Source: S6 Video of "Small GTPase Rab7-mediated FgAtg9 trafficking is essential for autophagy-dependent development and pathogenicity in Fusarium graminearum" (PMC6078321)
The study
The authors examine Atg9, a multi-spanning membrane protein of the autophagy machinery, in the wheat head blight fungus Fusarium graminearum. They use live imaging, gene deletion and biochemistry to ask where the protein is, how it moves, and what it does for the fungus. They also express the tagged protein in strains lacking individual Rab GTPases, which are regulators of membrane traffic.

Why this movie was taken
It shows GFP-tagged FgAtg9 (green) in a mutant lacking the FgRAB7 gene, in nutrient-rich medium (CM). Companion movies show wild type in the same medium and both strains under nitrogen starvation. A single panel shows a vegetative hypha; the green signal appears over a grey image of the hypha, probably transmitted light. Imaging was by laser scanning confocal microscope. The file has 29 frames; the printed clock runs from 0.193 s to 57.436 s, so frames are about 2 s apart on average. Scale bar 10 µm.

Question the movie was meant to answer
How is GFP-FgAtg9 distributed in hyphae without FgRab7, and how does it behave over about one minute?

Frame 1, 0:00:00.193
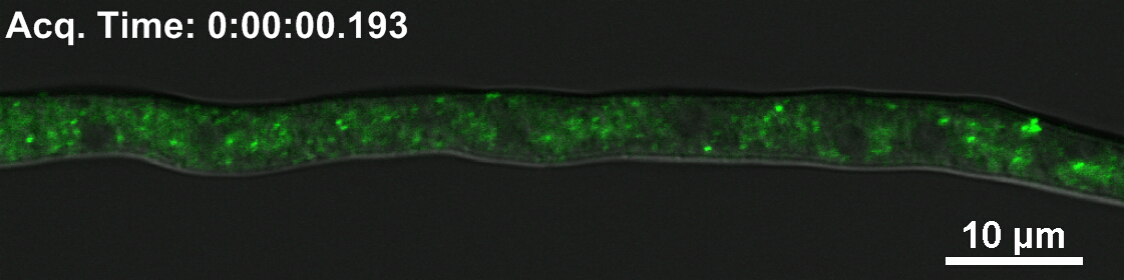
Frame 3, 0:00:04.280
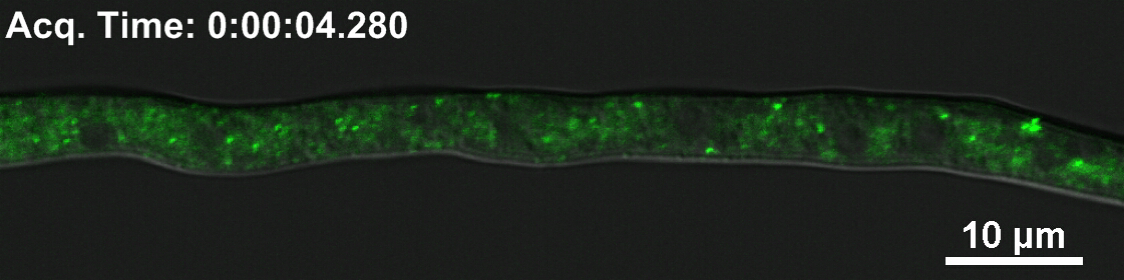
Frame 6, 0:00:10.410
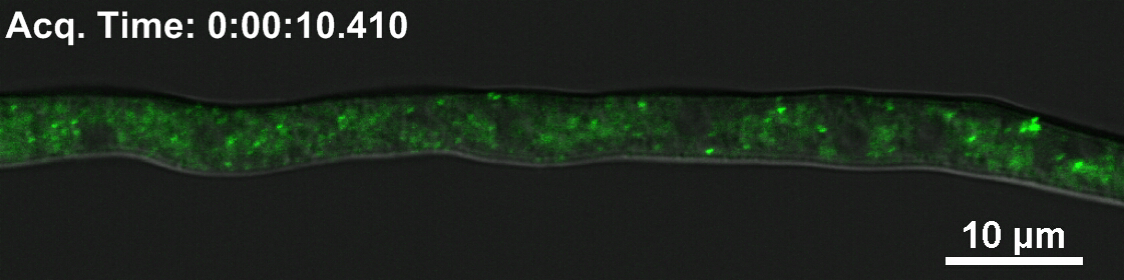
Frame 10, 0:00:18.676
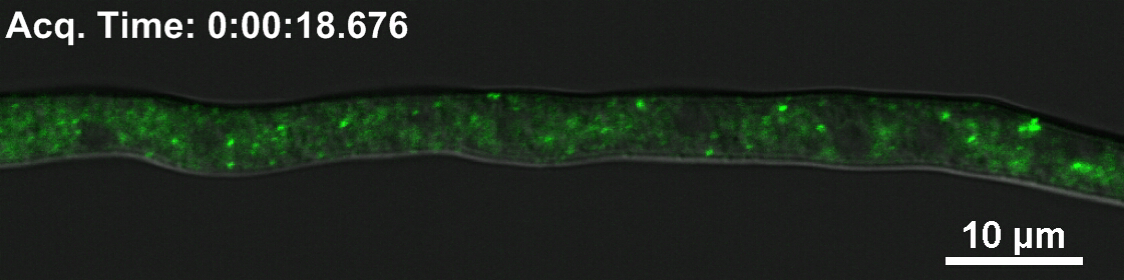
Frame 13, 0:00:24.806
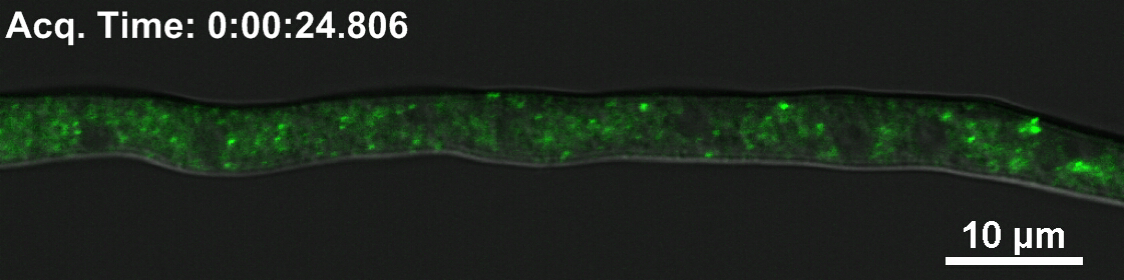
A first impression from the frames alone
Without FgRab7 most bright Atg9 puncta are locally confined, as if loss of Rab7 uncouples Atg9 carriers from transport. Seen: the bend cluster and several wall-side puncta keep their places for 57 s, and no long run is resolved. The notes' measurement is that about 70% of the brightest puncta still have one within 0.4 µm after 57 s, against about 25% in the one wild-type companion. Known: Rab7 is usually placed late, at endosome or autophagosome fusion with the vacuole, so an effect on resting Atg9 movement in rich medium is not the simplest expectation. Inference: FgRab7 may help make the mobile carriers or couple them to actin or motors. Poor mutant health or crowding of carriers are alternatives.

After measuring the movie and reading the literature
Without Rab7, Atg9 spots and cytoplasm slow
In one fungal filament lacking the traffic regulator Rab7, 18 of the 31 brightest spots of the autophagy protein Atg9 had a bright spot in the same place a minute later, against 8 of 40 in one normal filament, as the source paper already reports, but unlabelled material in that filament was slower too, so the effect may not be special to Atg9.

Tests that would settle this cannot be run here: many hyphae per strain, a complemented strain, and markers for another organelle, actin or motors. One control that could be run, movement of unlabelled cytoplasm, came out partly against the reader's idea.

Atg9 is a membrane protein that normally shuttles on small carriers. In one hypha without FgRab7 in rich medium, 18 of the 31 brightest GFP-FgAtg9 spots have a bright spot within 0.4 um in the last frame, against 8 of 40 in one wild-type hypha. Over all frame pairs at 55 s it is 47% against 19% (DMSO 12%); chance is about 5%. Drift, the bend cluster, noise, blur and brightness do not explain this. Wild type under Latrunculin A gives 46%, so the measure finds known confinement.

The effect is not uniform. The left three segments of the mutant hypha keep 6 of 26 spots, close to wild type, while the right two keep 14 of 17. The faintest ranked spots barely differ from wild type (19% vs 15%). "Almost static" is too strong for the whole population.

Is only Atg9 slow? The grey texture inside the hypha, which carries no label, also changes more slowly in the mutant: 21% of its one-minute change happens within one frame, against 49% in wild type, without overlap between segments. Its relaxation resembles Latrunculin A. Yet DMSO-treated wild type has similarly slow grey texture at 2 s (0.25) with mobile Atg9, although it catches up by 16 s. So general slowing is real in this hypha, and whether Atg9 is slowed beyond it cannot be told. In the starved mutant nearly everything visible is still, in 6 of 6 segments, so that movie says little about Atg9 in particular.

The source paper reports the main finding. Its text calls Atg9 "much slower or almost static" in this very movie, and Fig 4B plots the kymograph. Uncoupling from actin or motors is the reader's inference and is untested. The nearest other paper opened, PMC10441910, finds endosomes undetectable by FM4-64 and retromer diffuse in this mutant, so stalled carriers of altered identity are at least as plausible.

What is left as new is a caution from two mutant hyphae: the cytoplasm as a whole was slower in one and nearly still in the other. Poor health of these hyphae would look the same.

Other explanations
1. General slowing of the cytoplasm or poor mutant health as the main cause in CM (about 40%). For: grey relaxation is slower than wild type in 8 of 8 mutant segments and like Latrunculin A; the mutant is described as growing poorly (PMC10441910). Against: the DMSO comparison above; the fluctuation size equals wild type (residual SD 1.32 vs 1.36), so the hypha is not inert.
In S7 this rival is strong: grey correlation 0.97 at 55 s against 0.43 in starved wild type, in 6 of 6 segments at least 0.95, and change only 0.017 of total variance against 0.55. S7 cannot show Atg9-specific arrest.
2. Stalled or clustered compartments because endosome identity is lost (about 35% as mechanism, may coexist with 1). For: PMC10441910; fixed clusters at the bend. No marker in S6.
3. Loss of actin or motor coupling (about 15% as mechanism). For: likeness to Latrunculin A, in green and grey. No direct test.
4. Hypha-to-hypha or position difference unrelated to Rab7 (about 20%). For: n = 1 and the patchiness within S6.
5. Crowding, drift, bleaching, noise, brightness selection (under 5%): checks.

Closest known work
PMC6078321 (opened): same movie, same conclusion. Left as new: only persistence counts and the grey-texture control.
PMC10441910 (passages opened): nearest other paper; same fungus and mutant. Retromer subunits become diffuse, FM4-64 endosomes undetectable; different cargo, and loss of puncta rather than still puncta.
PMC4674805 (passages opened): FgMon1, exchange factor of FgRab7; delayed endocytosis, defective vacuole fusion and autophagy; no Atg9 motility in passages read.
PMC10196871 (abstract only): yeast retromer and Vps1 mutants alter Atg9 distribution.
PMC7814966 (abstract only): M. oryzae retromer needs MoYpt7; not Atg9.

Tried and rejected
My first reading, that Atg9 slowing in CM exceeded any general slowing, is withdrawn. It relied on equal grey fluctuation size and equal 55 s grey correlation; those include fixed structures such as the wild-type septum and do not measure speed. The noise-corrected relaxation shows slower grey too. First masks for S3 and S5 were too small; values discarded, polygons used in a check. Whole-image correlation in starved wild type is vacuole-dominated. Green leakage into grey is small. Relaxation shape in S7 is uninformative because change is near noise; only its size is used.

